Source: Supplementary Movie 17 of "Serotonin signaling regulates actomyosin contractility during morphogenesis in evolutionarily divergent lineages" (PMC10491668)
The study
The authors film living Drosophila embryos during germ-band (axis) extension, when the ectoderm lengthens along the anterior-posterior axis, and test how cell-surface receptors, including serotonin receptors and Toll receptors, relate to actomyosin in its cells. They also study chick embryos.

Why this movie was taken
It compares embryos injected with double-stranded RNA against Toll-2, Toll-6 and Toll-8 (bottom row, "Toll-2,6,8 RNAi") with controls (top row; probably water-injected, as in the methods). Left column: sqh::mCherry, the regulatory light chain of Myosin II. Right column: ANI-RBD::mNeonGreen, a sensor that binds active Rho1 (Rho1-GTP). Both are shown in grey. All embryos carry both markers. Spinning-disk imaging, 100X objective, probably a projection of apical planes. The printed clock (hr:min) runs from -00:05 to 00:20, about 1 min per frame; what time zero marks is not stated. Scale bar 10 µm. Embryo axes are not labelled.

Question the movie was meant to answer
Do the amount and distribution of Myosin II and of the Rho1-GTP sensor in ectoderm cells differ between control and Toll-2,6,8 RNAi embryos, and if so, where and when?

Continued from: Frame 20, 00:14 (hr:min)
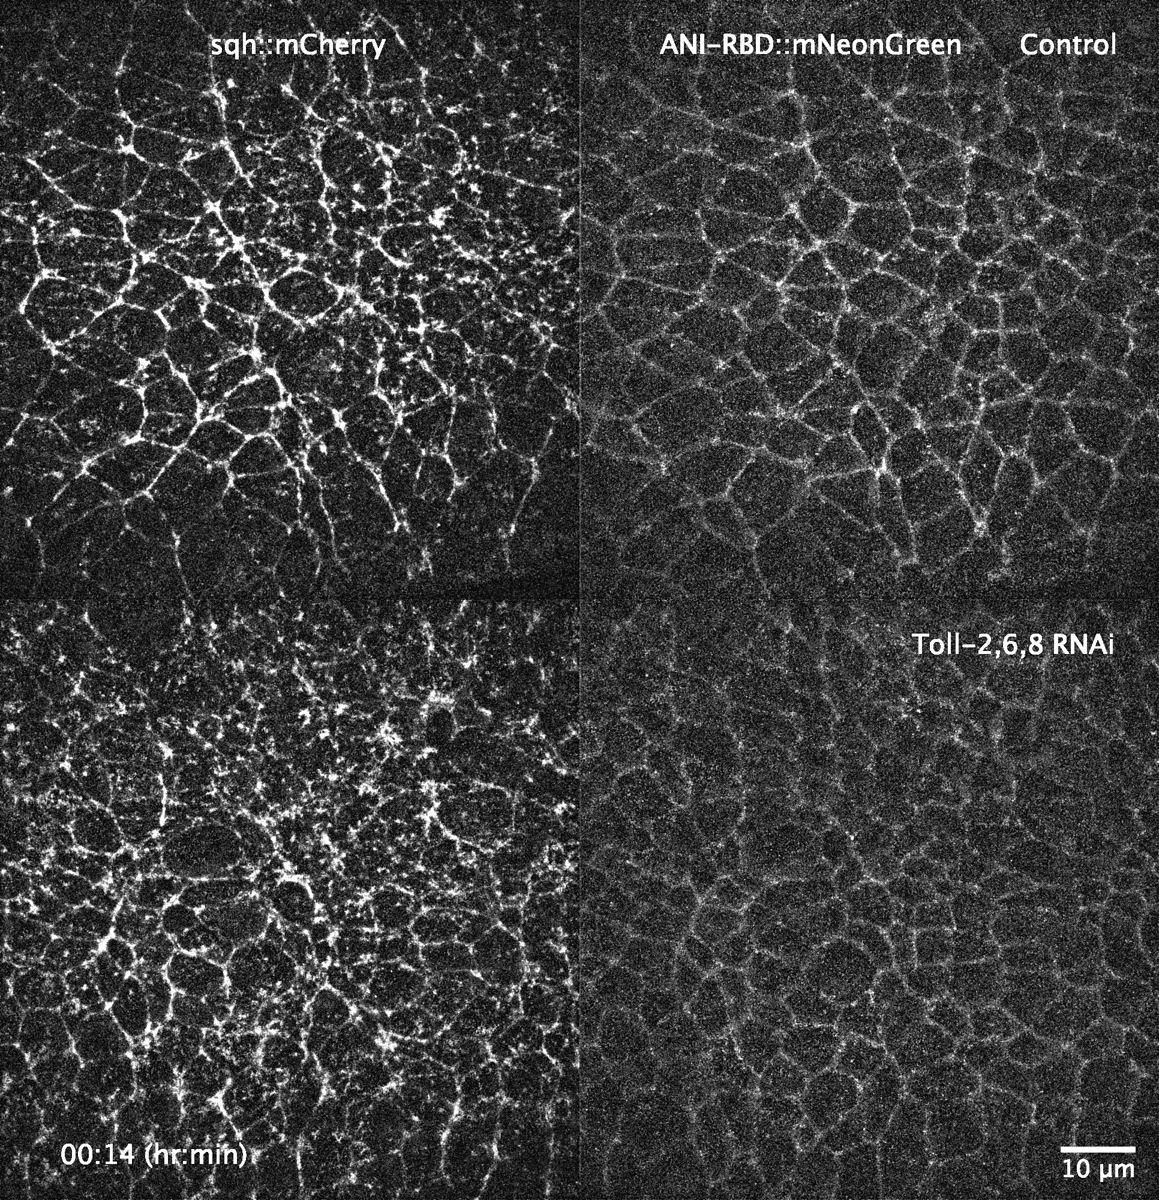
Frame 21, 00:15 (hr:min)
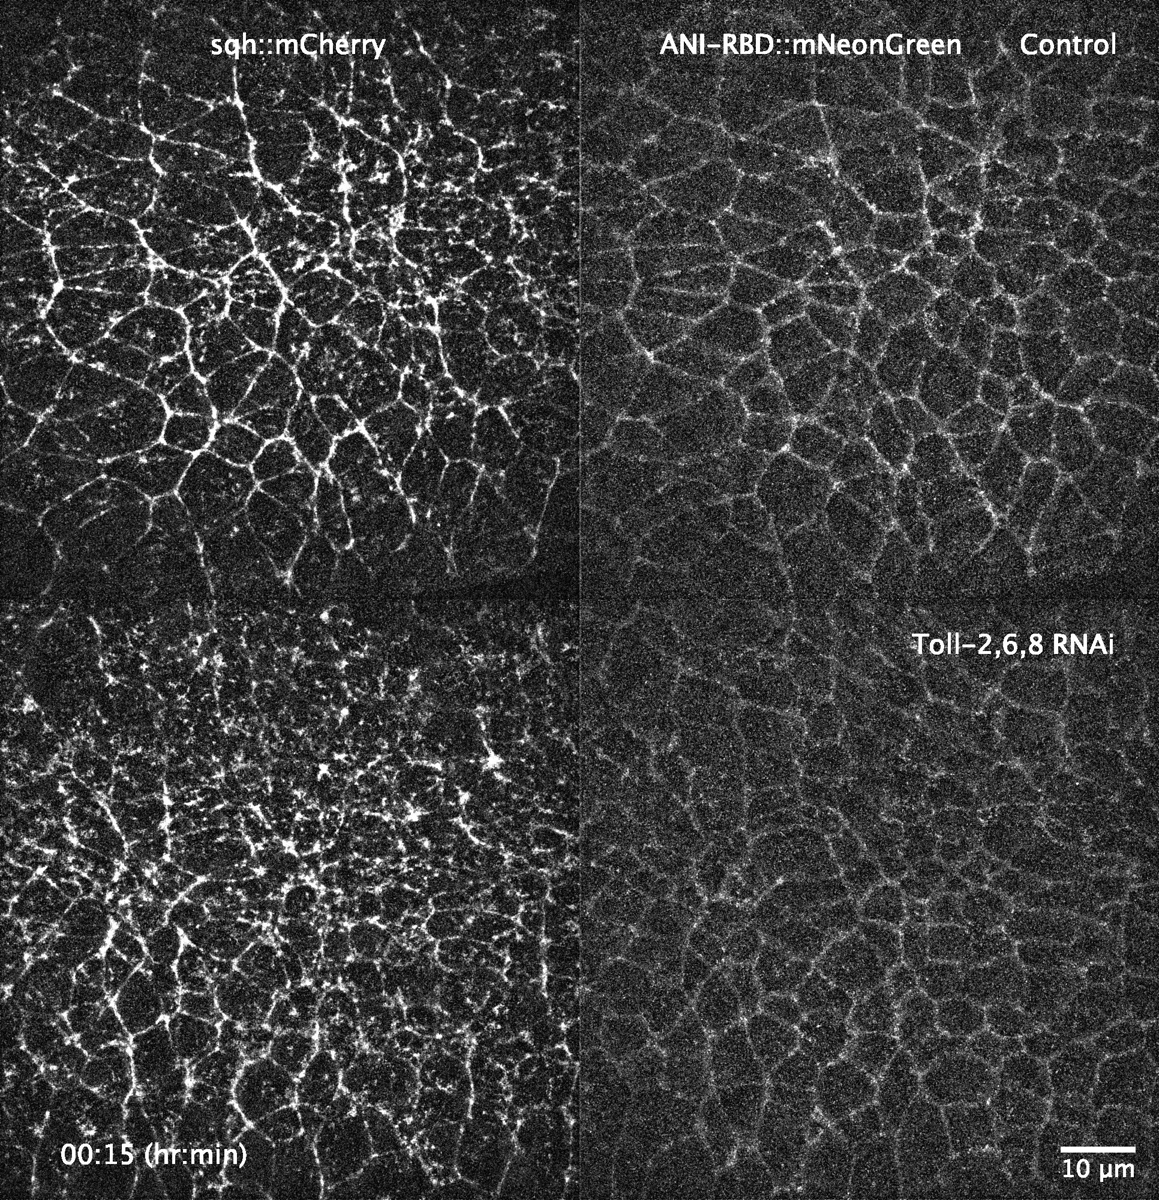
Control cells are shifting contractile effort to other stretches of the cables, while the lines themselves persist and the tissue flow starts to slow, to about 3 µm per minute. Sqh has thickened along the upper cable and at a cluster on a neighbouring line, and local Rho1-GTP sensor enrichment matches both, so Rho1 is probably recruiting myosin there. The nearly complete ring around the round cell has thinned, especially along its trailing side, so that junctional gain was brief. Across the cable from it, Sqh has regathered into medial clumps and strands, consistent with another pulse. The new contact at the former rosette holds but has shortened to about 1.5 µm, so it is not yet growing steadily.

Toll-2,6,8 RNAi cells again carry dense medial puncta where many interiors looked cleared. One large oval profile can be followed: it keeps its size and elongated shape and regains some Sqh, which favours a pulse trough over mitotic rounding for that cell. Several roughly parallel Sqh lines now span a few cells, yet the sensor remains faint without comparable enrichment along them: aligned recruitment is possible, but patchy.

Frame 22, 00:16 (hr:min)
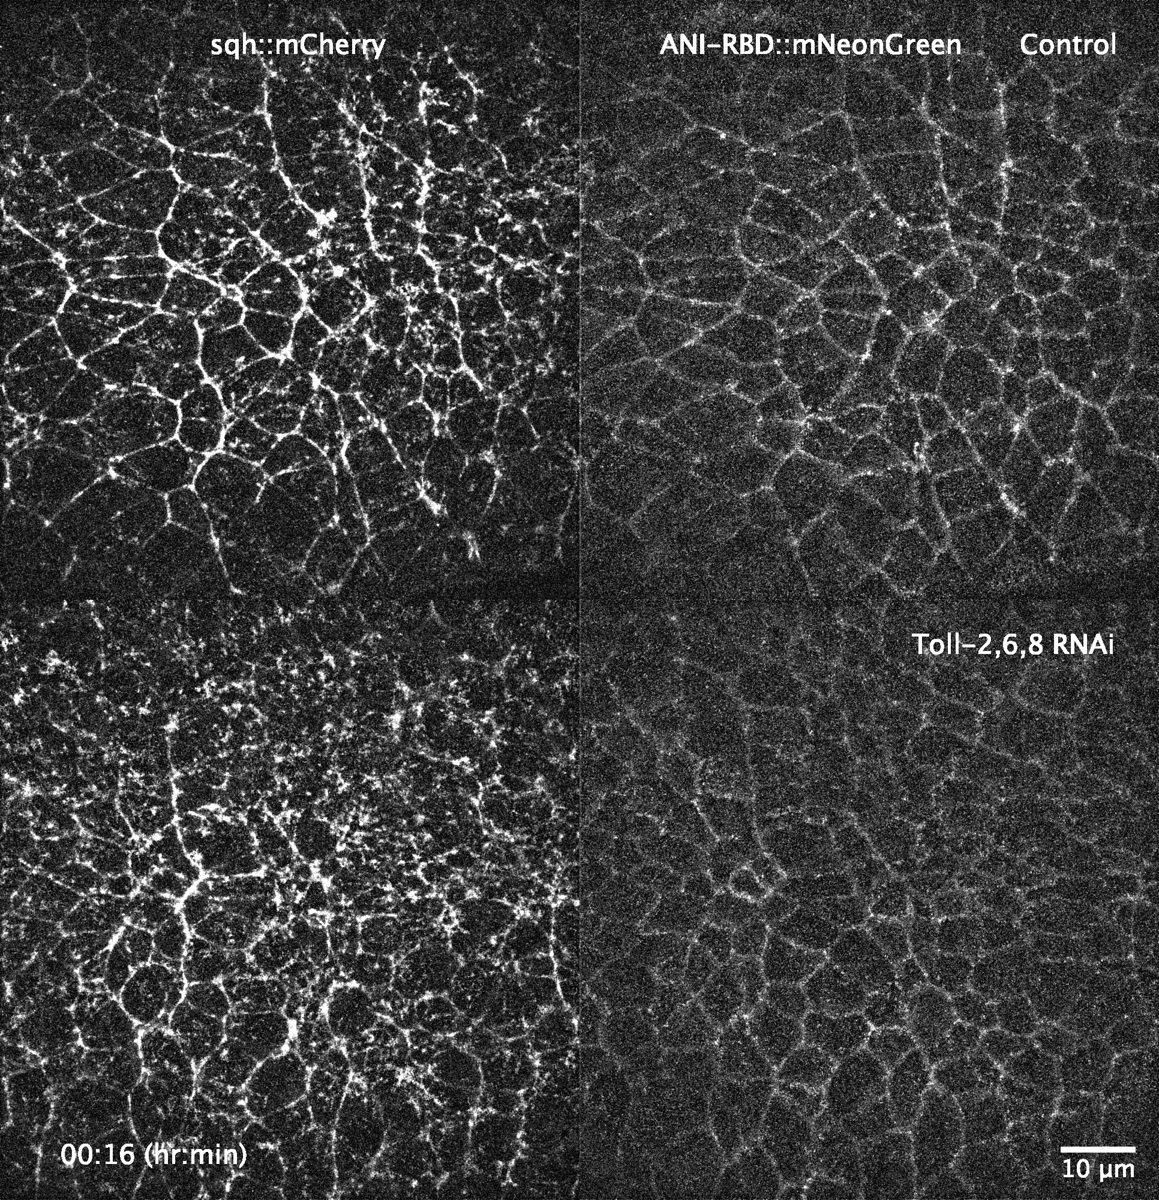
Control cells are gathering Myosin II into nodes along cables that endure as the sheet drifts another 2-4 µm, more slowly than before. The lower end of the upper cable has condensed into a dense, star-like Sqh cluster with only a modest Rho1-GTP rise, whereas a vertex on the neighbouring cable and the end of a trailing line gain Sqh with clear sensor spots. Rho1 is probably recruiting myosin at those two sites; at the first, Sqh may be gathered by contraction or outlast a brief Rho1 burst. One border roughly across the cables also thickens without clear sensor enrichment, so polarity remains a bias. At the former rosette, the sensor is bright again beside the short new contact, whose two ends remain apart.

Toll-2,6,8 RNAi cells now carry a cable spanning several cells, thickened at one node. Beside it, the sensor rings a small cell, so strong local Rho1 activity is still possible. This cell-encircling pattern is not a cable-like bias, and dense medial clusters persist nearby.

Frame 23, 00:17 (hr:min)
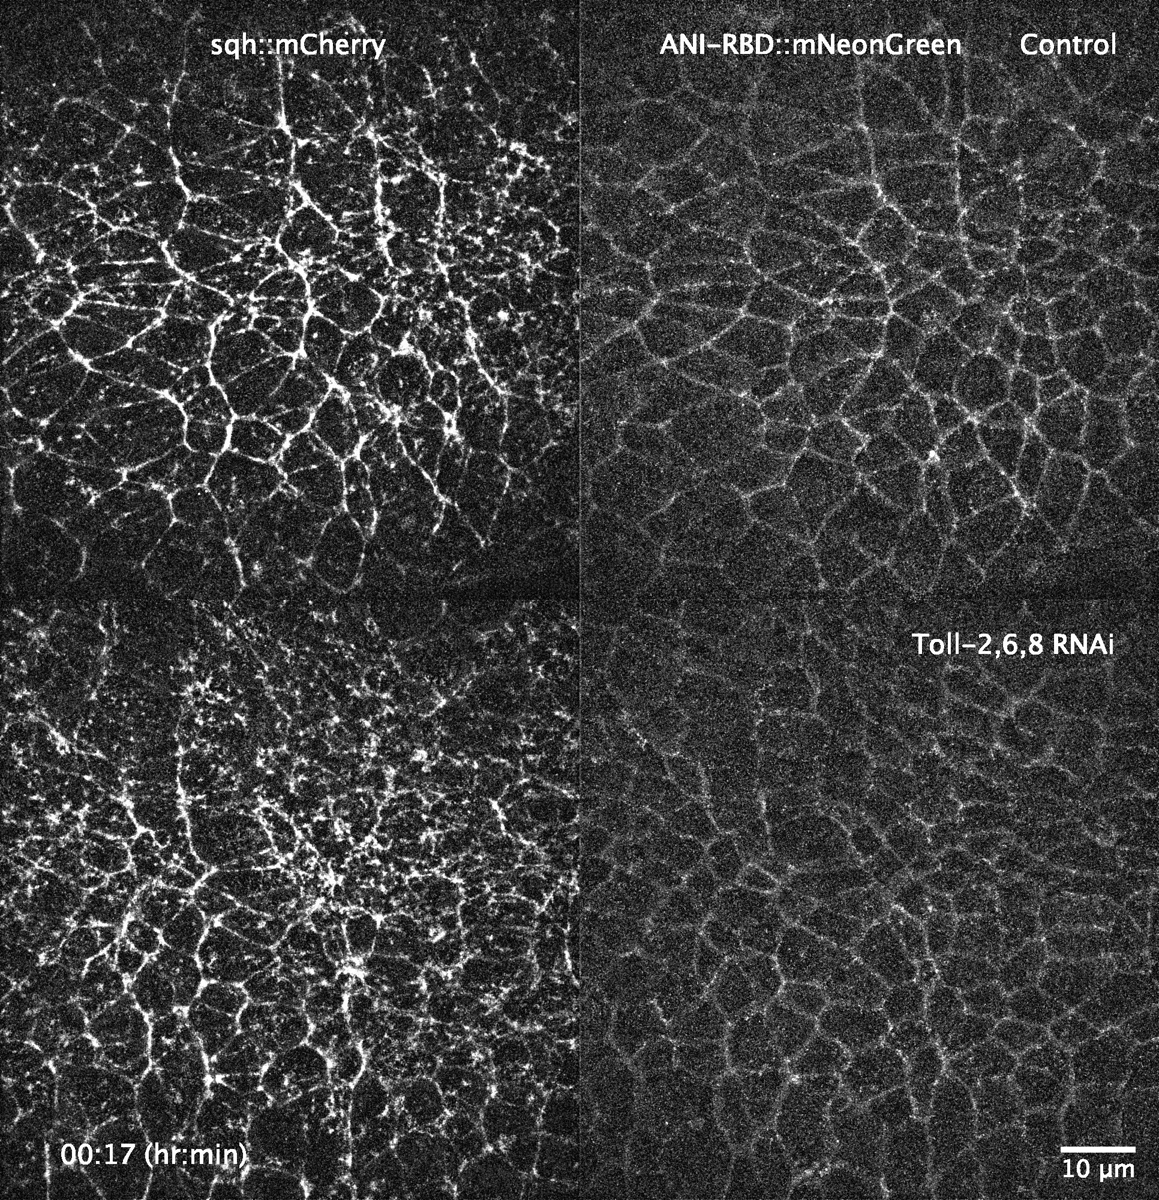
Control cells are redirecting Rho1 activity between neighbouring cables. The star-like Sqh cluster at the lower end of the upper cable is no longer distinct, leaving mostly thin junctional lines, while the Rho1-GTP sensor now marks a long, nearly continuous stretch of this cable. That weakens a simple reading in which sensor brightness tracks Sqh accumulation: Rho1 may be replenishing the cable after a local contraction relaxed. On the neighbouring cable the sensor fades, but spots remain near the ends of the trailing lines, so some junctional Rho1 sites outlast a minute. The new contact at the former rosette, about 2 µm long, is now lined with Sqh and bright in sensor at one end, so the exchanged cells keep touching.

Toll-2,6,8 RNAi cells lose the thick node on their cable, although the line remains, and the sensor ring around the small cell weakens, as expected of brief activity. Farther along, Sqh gathers densely over a small, sensor-outlined cell on an aligned line with a faint matching sensor line, suggesting local Rho1-linked contraction there. Several such lines now run in parallel among the clusters, so directed myosin recruitment persists under knockdown but remains patchier than in control.

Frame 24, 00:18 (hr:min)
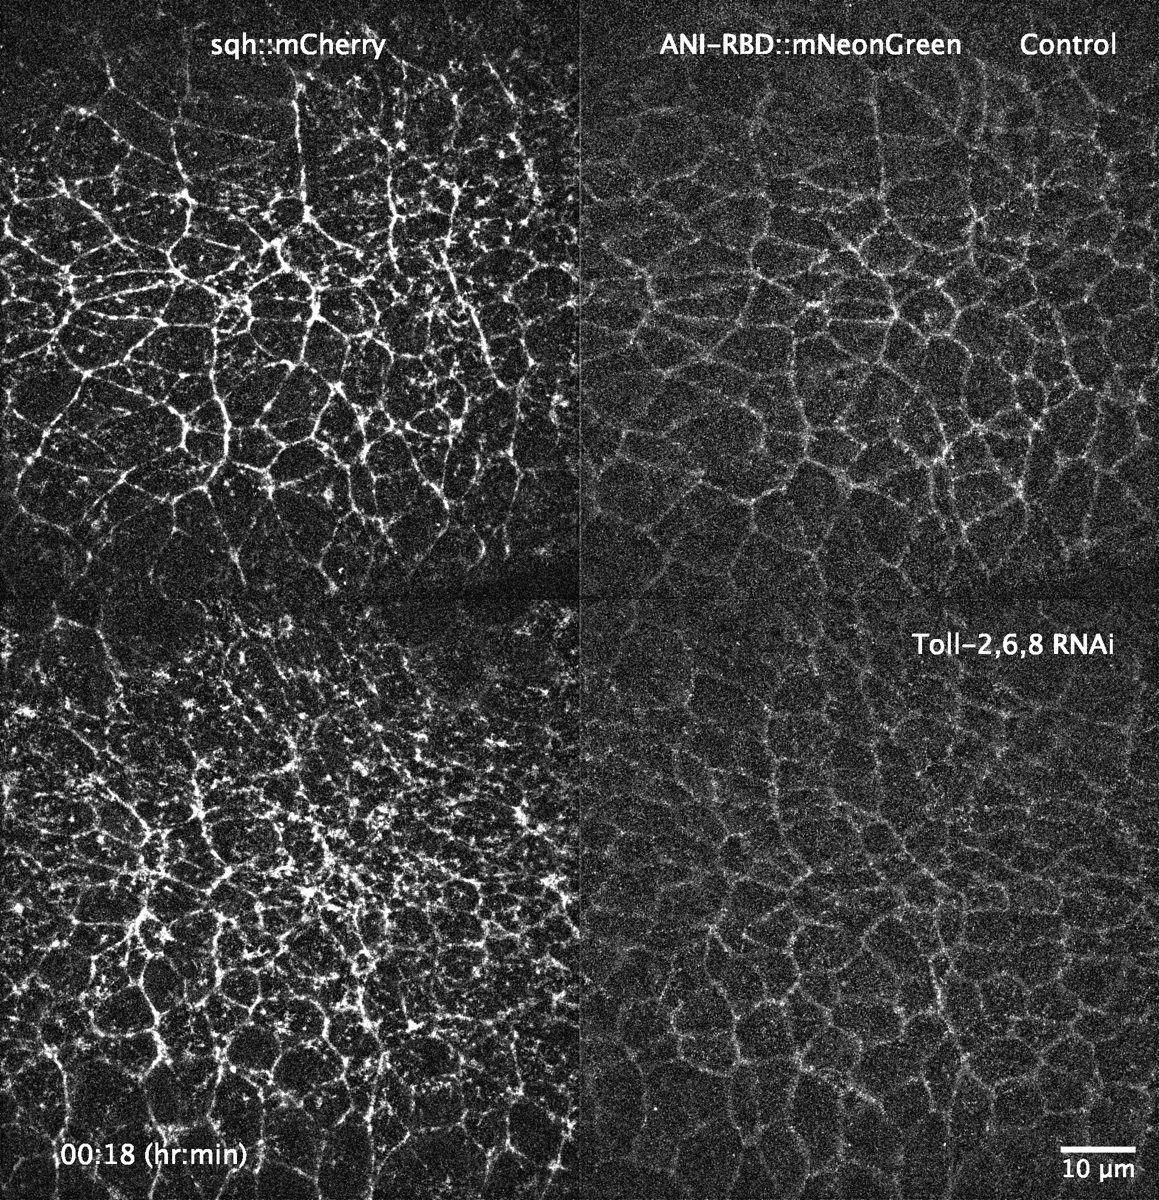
Control cells are relaxing several nodes into thin, continuous cables while contracting locally beside them, and the sheet has slowed to little over 1 µm per minute. Sqh that was thick on the neighbouring cable has thinned into a smooth line, and the trailing line now looks straighter, with fewer clusters around it. On the upper cable, Rho1-GTP sensor still marks part of the stretch seen a minute ago, and the brightest vertex coincides with a dense Sqh node, which fits Rho1 replenishing myosin there. Where scattered puncta lay between cables, Sqh now forms a small ring with a matching sensor spot. This could be a cell narrowing its apex or a brief medial contraction.

Toll-2,6,8 RNAi cells have cleared the dense Sqh from the small cell's apex into a tight ring around it, while the sensor line through this site is now longer and clearer. Sustained, directed junctional Rho1 activity therefore survives on this line. Dense Sqh clusters still fill much of the tissue, and most other borders remain weak in sensor.

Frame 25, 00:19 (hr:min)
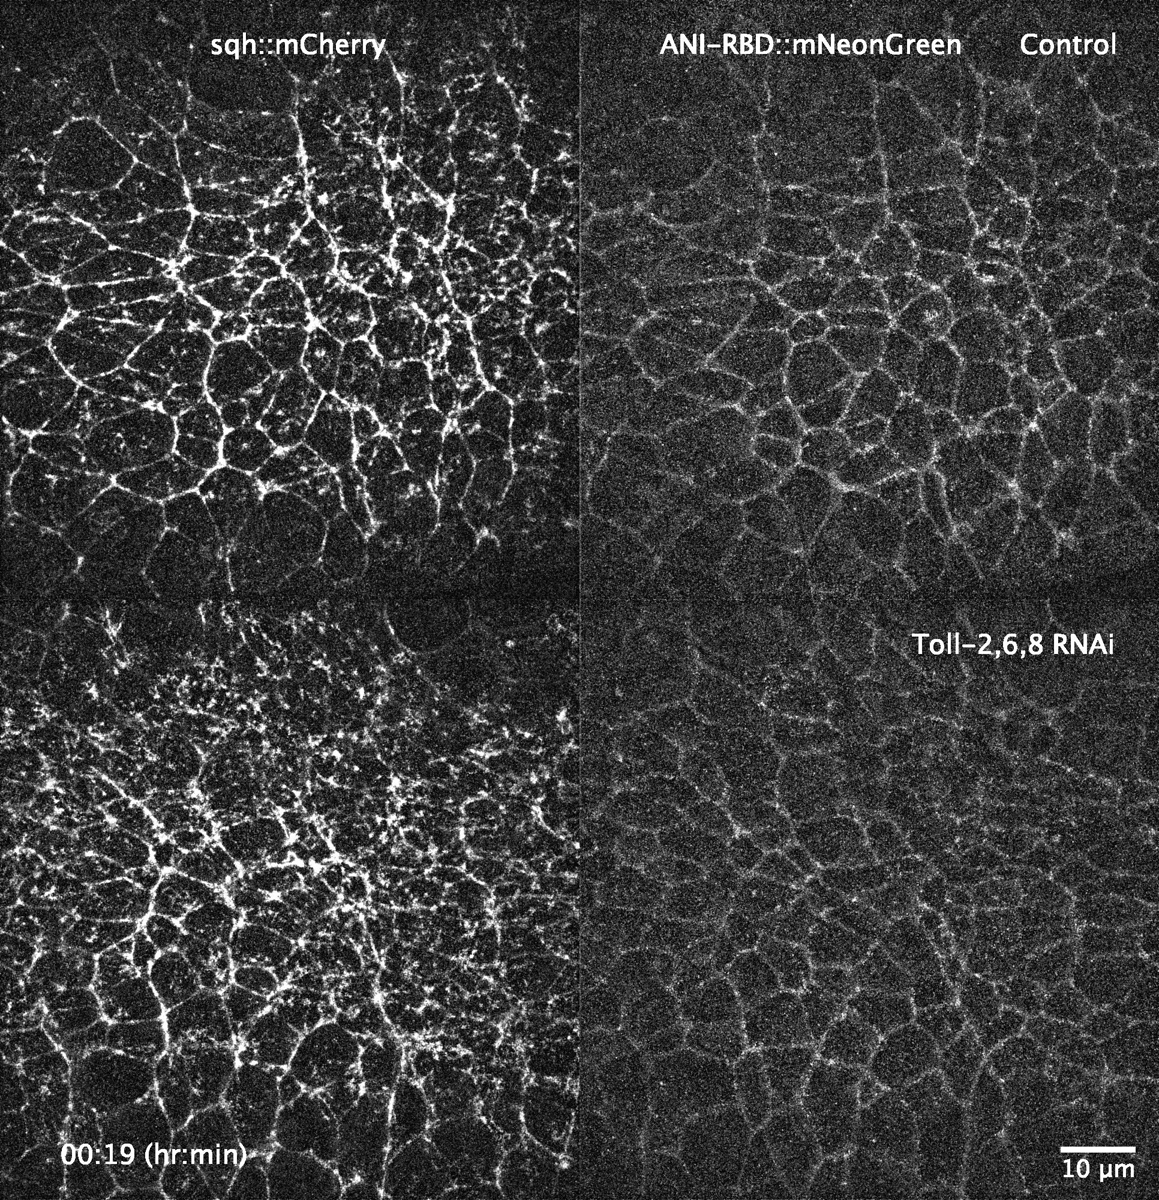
Control cells restart medial contractions beside their cables while the cables relax and stay continuous. Among the smaller cells near the trailing line, Sqh clusters thicken again, and one carries a compact new clump of Rho1-GTP sensor, consistent with a local Rho1 burst; the clearing at 00:18 was therefore probably a pulse trough. In a round cell beside the upper cable, by contrast, a medial clump of sensor and Sqh has lasted about two minutes, so not every medial Rho1 site is that brief. The dense vertex on the upper cable loses Sqh and sensor, as other relaxed nodes did. The small Sqh ring remains as a tiny, sensor-outlined profile, which favours a narrow cell apex over a passing medial contraction. Nearer the edge of the view, one cell widens and clears its medial Sqh, perhaps rounding for mitosis.

Toll-2,6,8 RNAi cells join Sqh into smoother cables, with at least three lines roughly parallel. The small cell's Sqh ring has merged into the lines beside it, though the sensor still appears to leave a small apex there. The sensor line is now patchier. Sqh also forms a thick bar across the cables without a clear sensor match. Knockdown cells can thus still build strong cables, now about as aligned as in control, but with weaker visible Rho1-GTP enrichment.

